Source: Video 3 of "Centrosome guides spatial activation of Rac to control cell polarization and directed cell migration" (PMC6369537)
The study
The authors use cultured human retinal pigment epithelial (RPE) cells with and without centrosomes to ask how the centrosome relates to microtubules, focal adhesions and directed cell migration. The control line lacks p53, because cells without centrioles are not viable when p53 is present. Two further lines also lack SAS6 or STIL, proteins needed for centriole duplication, knocked out with CRISPR/Cas9.

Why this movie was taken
It is one of three matching movies of microtubule growth, one per line (control, SAS6 knockout, STIL knockout). This one is the p53/STIL double knockout, a line without centrioles. Cells were seeded on fibronectin and express GFP-EB3, which labels the growing plus tips of microtubules. The single panel is displayed in inverted contrast (dark = more GFP signal). Live spinning disk confocal, 100x objective, one frame every 2 s for about 2 min; the printed clock, apparently min:s, runs from 00:00 to 02:01. No scale bar is shown.

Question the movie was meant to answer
How do growing microtubule plus ends behave in a cell lacking STIL, in their distribution, direction, speed and persistence of growth?

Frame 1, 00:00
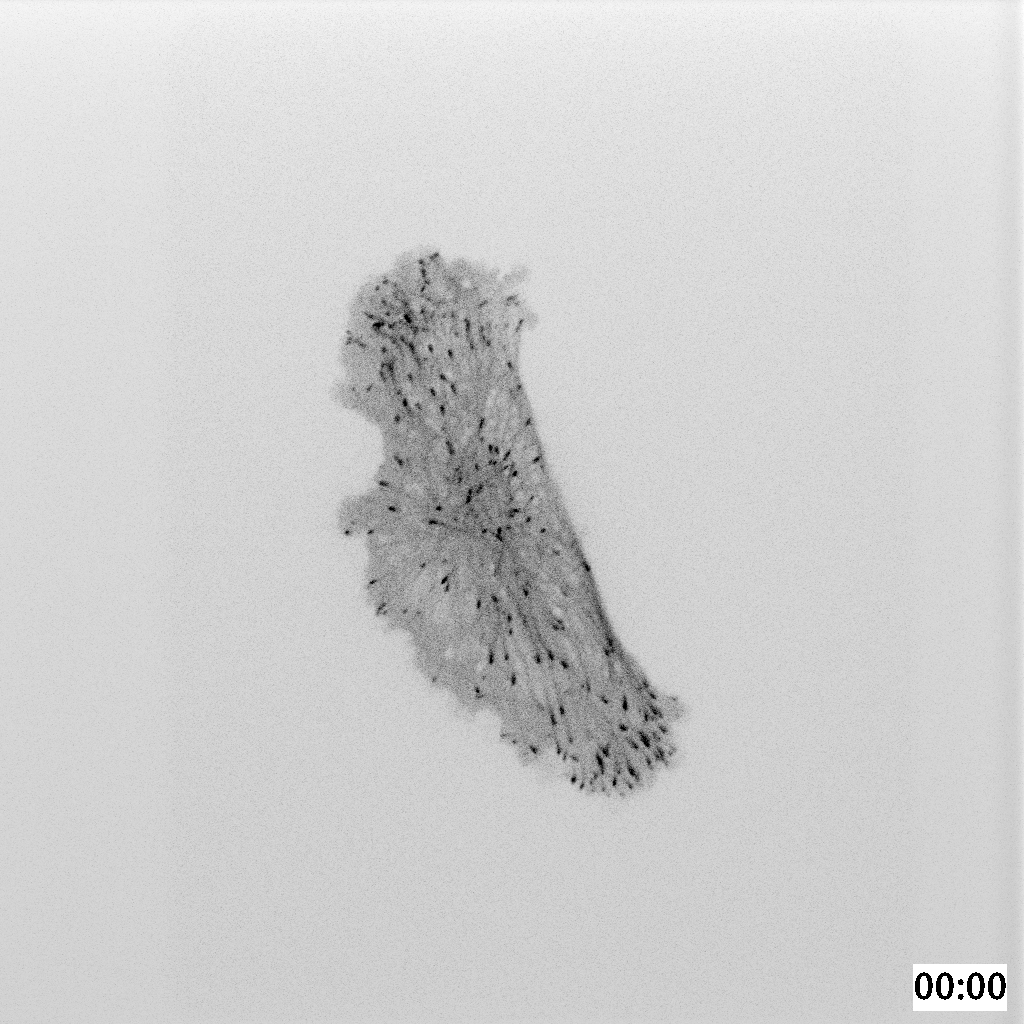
This RPE cell is growing many microtubules at once, and it does so without centrioles. A microtubule lengthens by adding GTP-tubulin at its plus end, and EB3 binds the short-lived cap just behind that tip, so each GFP-EB3 comet marks a growing end; paused or shrinking microtubules lose it. In control cells, the centrosome's pericentriolar material carries γ-tubulin complexes that nucleate and anchor much of the array. Without STIL, centrioles cannot duplicate and are lost, so this movie tests how growth is organised when that centre is missing.

The array is still not random. Comets and faint microtubule-lattice streaks fan out from a region near the cell middle, toward the lobed margin and along the cell's long axis, so some focus of nucleation or anchoring probably remains. In other acentriolar cells, the Golgi and clustered pericentriolar proteins can supply one, but neither is labelled here. Comets are dense at both ends of the elongated cell, most strikingly in the lower tip, where they are elongated toward the edge. The lobed side looks like spread lamella, whereas the opposite edge is smooth and taut, probably held by contractile actin bundles, with microtubules running alongside it. One frame cannot give growth direction, speed or persistence; the next frames must.

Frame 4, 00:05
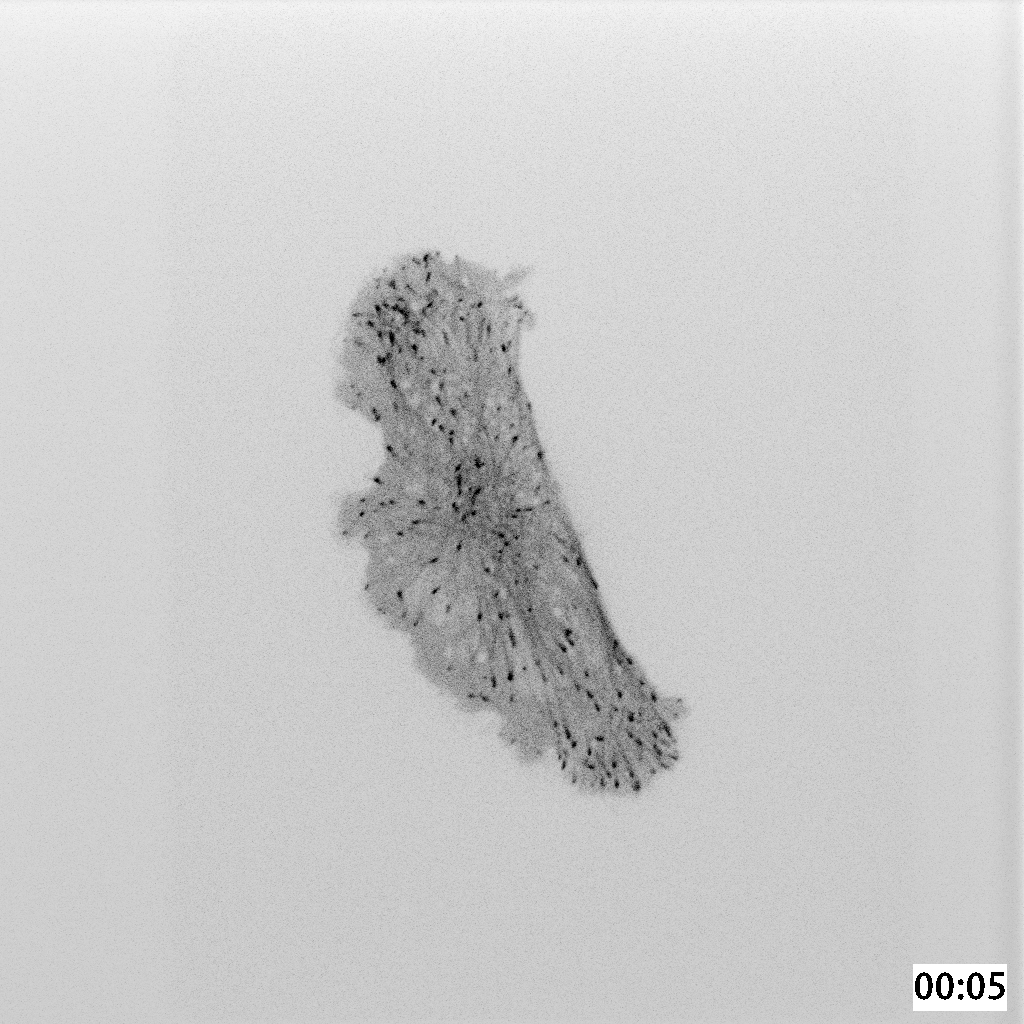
Most of the plus ends that can be followed are growing outward, so the radial pattern is a real polarity: plus ends face the margin and minus ends probably lie toward the cell middle. In the lower lamella, comets advance toward the edge along nearly straight paths, typically covering about two-thirds of a comet length every 2 s. One travels along the taut side toward the lower tip, with growth following the boundary.

Near the focus, comets keep appearing as others move away, including a short row toward the taut edge. This strengthens the case for continuing nucleation there without centrioles, though regrowth of existing microtubules could look similar.

At the margin, growth often stalls or ends: one left-edge comet barely moves, and several at the lower lobed edge lose EB3, meaning a pause or catastrophe, which EB3 alone cannot distinguish. The upper lobe is too crowded to assign directions confidently. The cell outline hardly changes, so the array turns over much faster than the cell moves.

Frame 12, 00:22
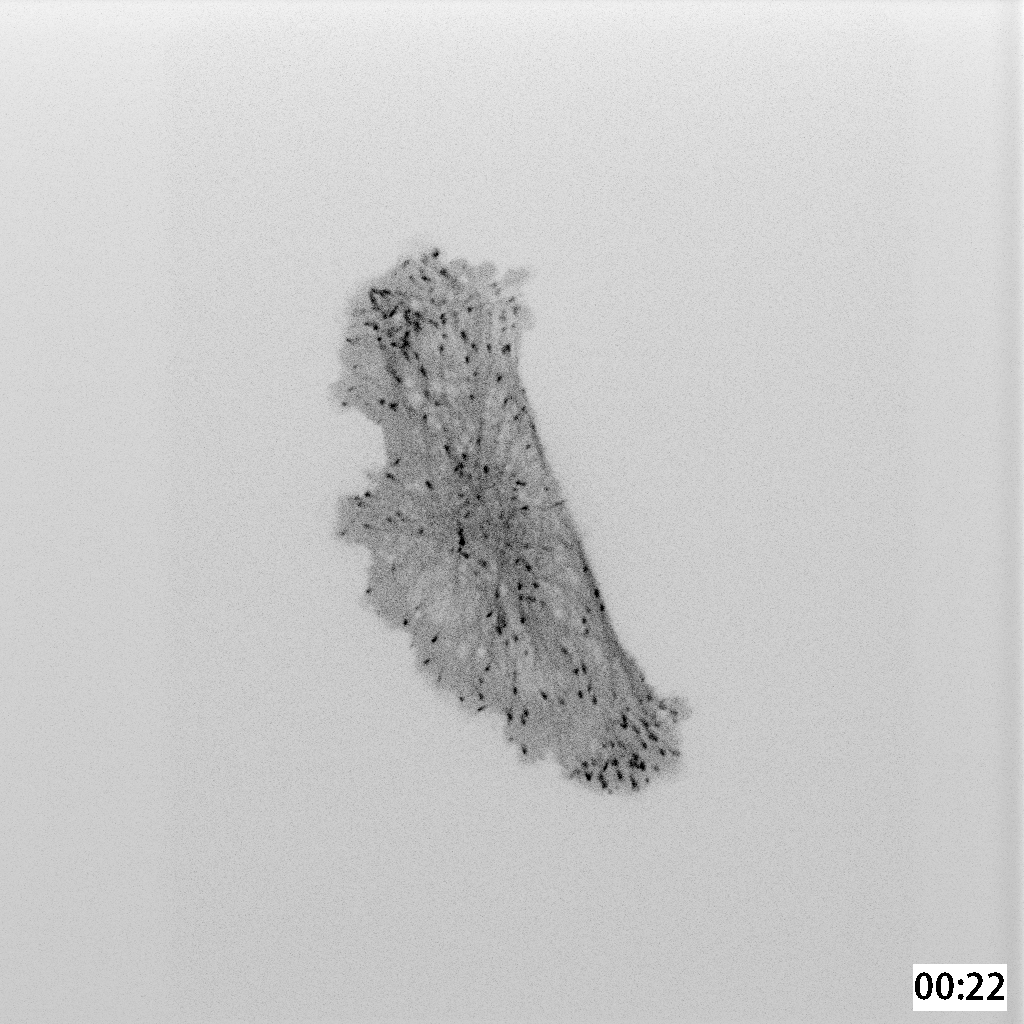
The focus near the cell middle keeps sending out plus ends for the full 17 s without moving noticeably, while individual comets come and go. That fits a lasting site of nucleation or anchoring better than regrowth from scattered microtubules. Which structure serves as the site is still unknown, though Golgi or clustered pericentriolar material remain candidates. By 00:22 a fresh row of comets lies beside it.

Growth along the long axis seems to be guided. Below the focus, a tight group of plus ends moves slowly toward the lower tip along roughly one line over the last 8 s or so, probably because microtubules grow along a shared bundle. Comets also continue to follow the taut edge.

The lower tip stays crowded as its comets turn over, so the supply of growing ends roughly matches their loss there. In the small side lobe, strong comets reach the margin and then fade, consistent with pausing or catastrophe. The upper lobe remains dense, with its growth directions unresolved, and the cell margin makes only small ruffling movements.

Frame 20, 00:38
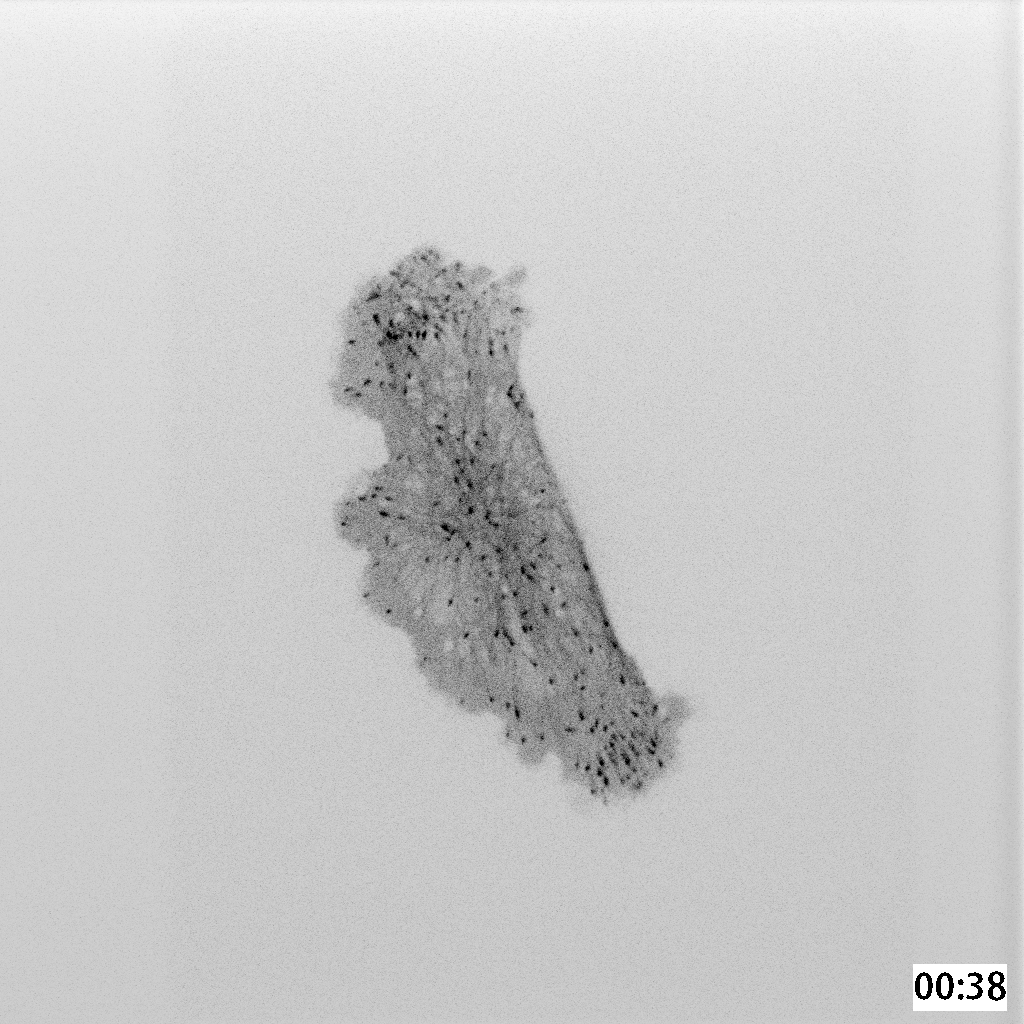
The acentriolar focus sends out a dense group of plus ends toward the upper lobe. They are packed beside it around 00:28 and spread outward along that path by 00:32 and beyond, which supports continued nucleation or regrowth from this site.

Below the focus, another train of comets runs toward the lower tip along the line used at 00:22. This repeated use strengthens the idea of a shared guide, probably a microtubule bundle, though neighbouring microtubules and actin are not labelled. Other plus ends still travel down the taut edge.

Microtubule growth is slowing across the cell: over 00:22–00:38 a typical plus end advances about a fifth less every 2 s than in the first 5 s. In the broad lamella on the lobed side, many plus ends near the margin have lost EB3 through pausing or catastrophe, while their replacements are only partway across. Slower growth probably delays that replacement. The lower tip stays crowded, suggesting that supply still matches loss there. The cell outline barely changes, and growth directions in the upper lobe remain unclear.

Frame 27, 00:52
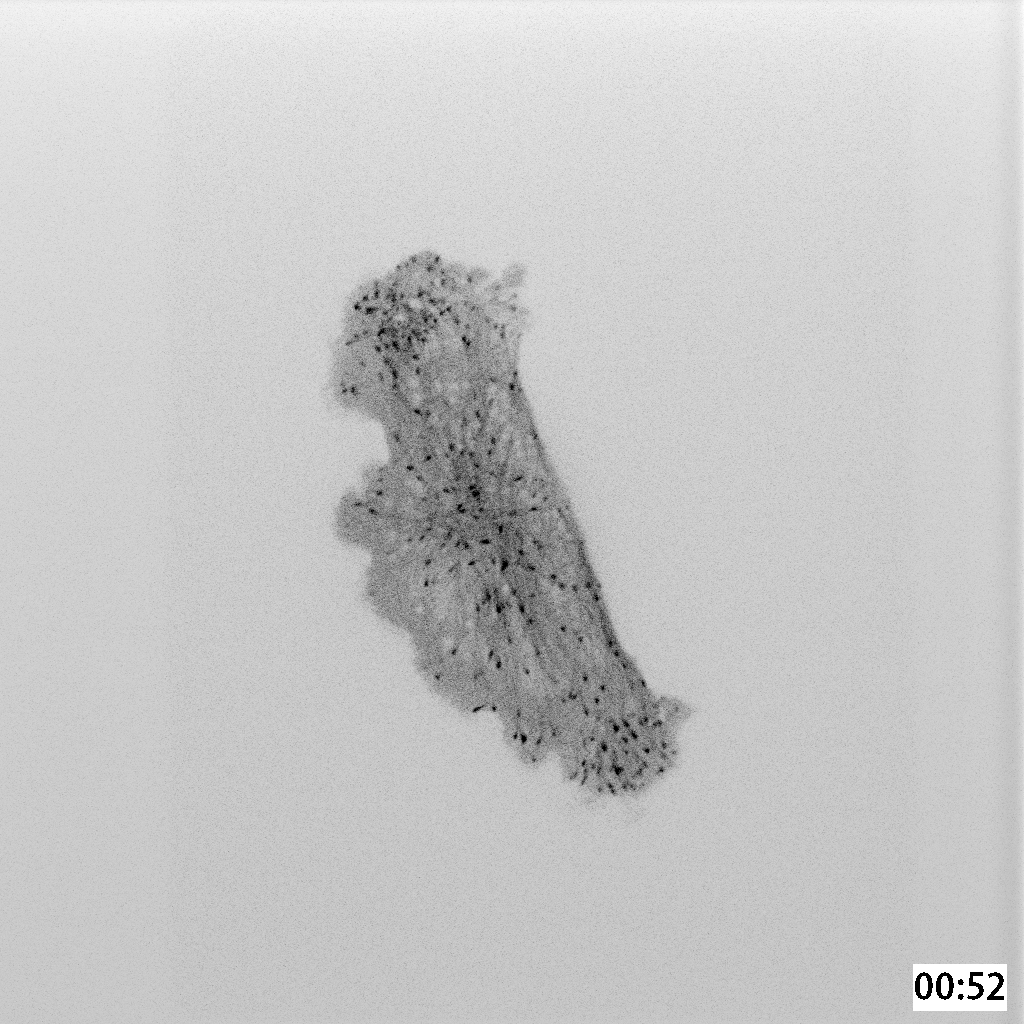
The focus sends plus ends out in several directions, not only along the cell's long axis. The group heading for the upper lobe at 00:38 moves away and thins by about 00:44. From about 00:48 new comets gather around the centre, and by 00:52 they form a loose arc facing the broad lamella, with a short row extending toward the taut edge. This aster-like output strengthens the case for a persistent acentriolar nucleating or anchoring site, although EB3 cannot separate new microtubules from regrowing ones.

Below the focus, the earlier train moves on toward the lower tip and another cluster follows by 00:48–00:52. Repeated use of this corridor again suggests guidance along existing microtubules.

In the small side lobe, strong comets persist near the margin until about 00:44, then become fewer as growth pauses or ends. The upper lobe's compact group becomes more scattered, probably by outward growth and turnover, but individual paths remain ambiguous. The lower tip stays crowded and the cell outline nearly fixed.

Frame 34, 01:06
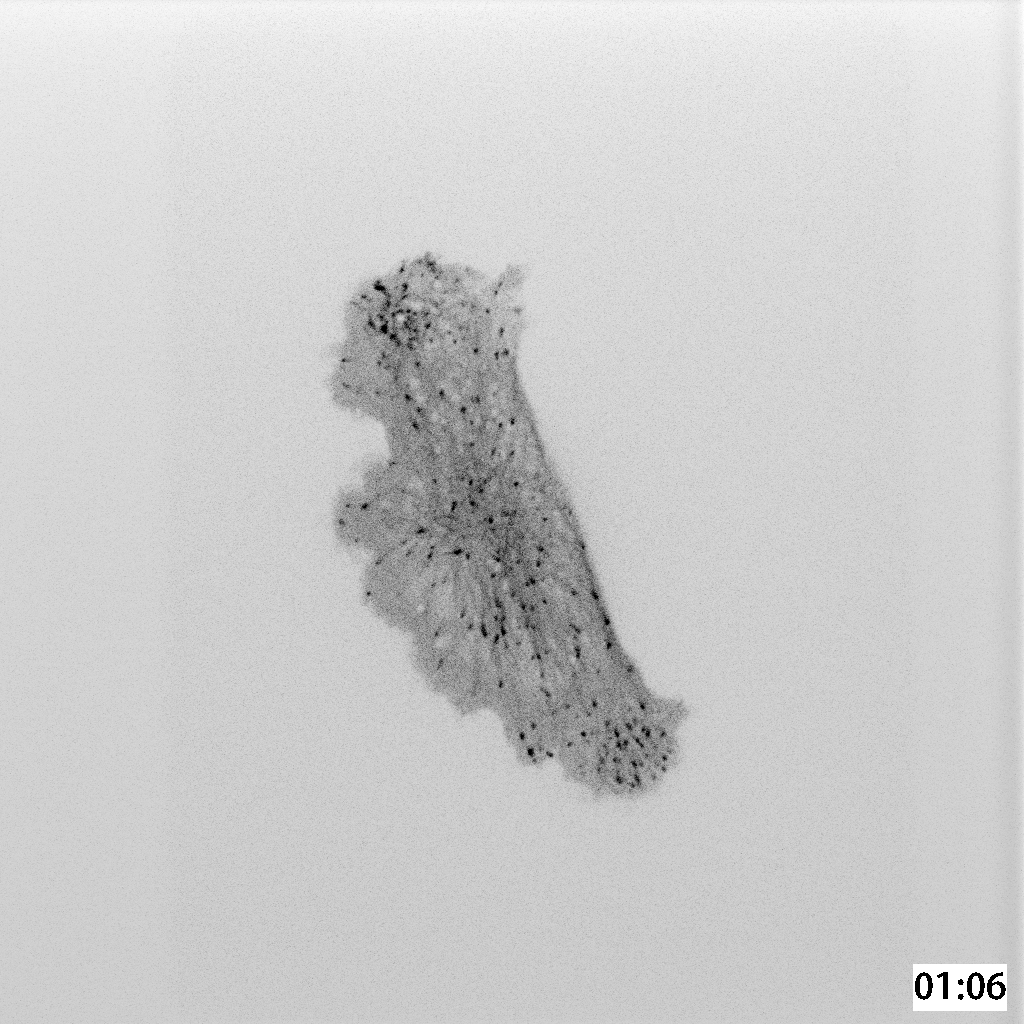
The acentriolar focus keeps releasing plus ends, and its output now spreads into a wide fan. The arc seen at 00:52 loosens as comets move into the broad lamella. Below the focus, growing ends occupy several roughly parallel lanes toward the lower margin by about 01:00, with more following by 01:06. This suggests guidance by a set of aligned tracks, probably existing microtubules.

Plus ends also spread through the neck toward the upper lobe, while fresh comets appear on the lamella-facing side of the focus. The site therefore still supplies opposite directions at once, whether by nucleation or regrowth.

Growth has continued to slow and is now more than a third below its starting rate. The comets have also shortened along their direction of travel, as expected if each growing end carries a smaller cap.

In the upper lobe, comets crowd around a small clear patch, probably an organelle. Most of those that can be followed come from the direction of the focus, so arriving ends explain the crowd better than a second local source. Few growing ends remain at the broad lamella's margin, consistent with pausing or catastrophe there, whereas the lower tip stays populated. The cell outline barely moves.

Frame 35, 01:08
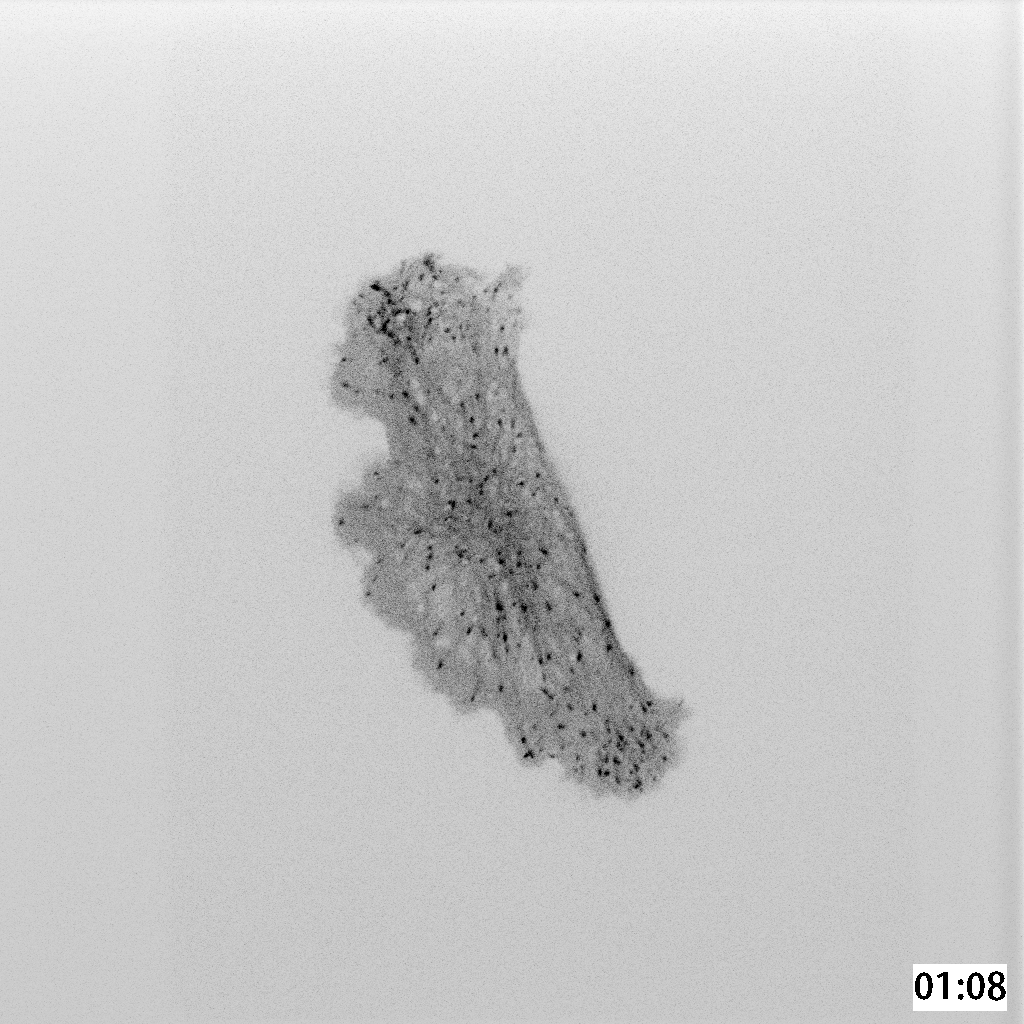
Over these 2 s, the array keeps growing in opposite directions from its acentriolar focus. Several plus ends in the neck step toward the upper lobe, while comets in the broad lamella and along the taut side step toward the lower tip. The four strong comets on the taut side advance only slightly but keep their order and spacing, as expected if microtubules extend along the same boundary.

EB3 loss is local rather than synchronous. In the small side lobe, one strong comet fades to a faint streak, consistent with a pause or catastrophe, while its neighbour at the very edge persists almost in place. Two comets at the lower lobed margin also barely advance yet keep EB3, so reaching the edge can slow growth, perhaps by mechanical resistance, without immediately ending it. Below the focus, some leading comets weaken while strong ones remain behind. In the upper lobe, the clear patch and the crowd of growing ends beside it both persist, so this step does not change the view that these are mostly arriving ends. The outline is essentially unchanged.

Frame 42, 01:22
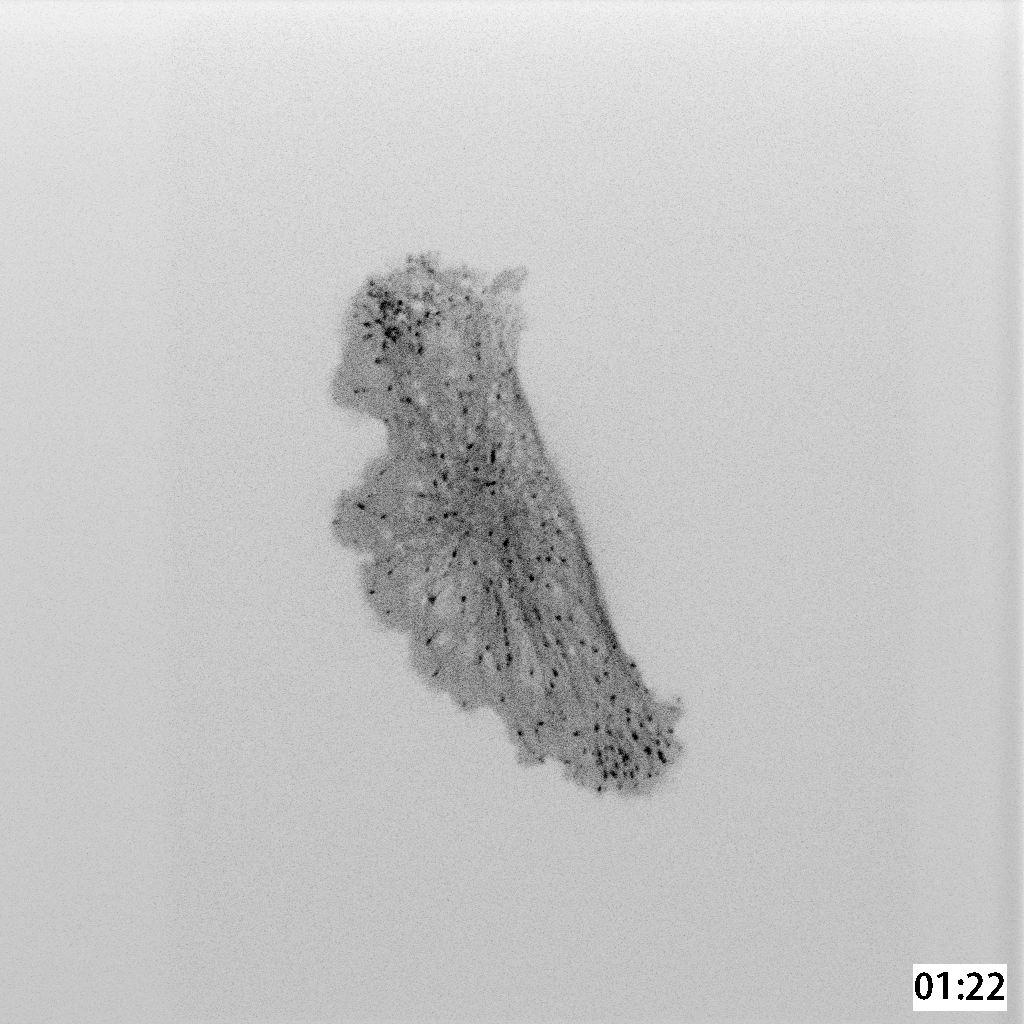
The acentriolar focus renews its output on nearly every side, so the array now looks most like an aster. Comets cluster just above the focus by about 01:18. By 01:22 short radial streaks point into the broad lamella while other plus ends head for the neck, again fitting repeated nucleation or regrowth from a lasting site. Below it, several growing ends line up in single file toward the lower margin, supporting guidance along shared tracks.

Traffic along the taut side varies: a few strong comets still follow that edge until about 01:18, but few remain by 01:22. The numbers are too small to show a rhythm. The two comets that had stalled at the lower lobed margin fade after about 01:12, so growth there was slowed first and then paused or ended. In the side lobe, the edge comet weakens as a strong one appears behind it.

The upper lobe's comets form a compact crowd beside the clear patch again, consistent with continued arrival of growing ends there. The lower tip remains crowded and the outline nearly fixed.

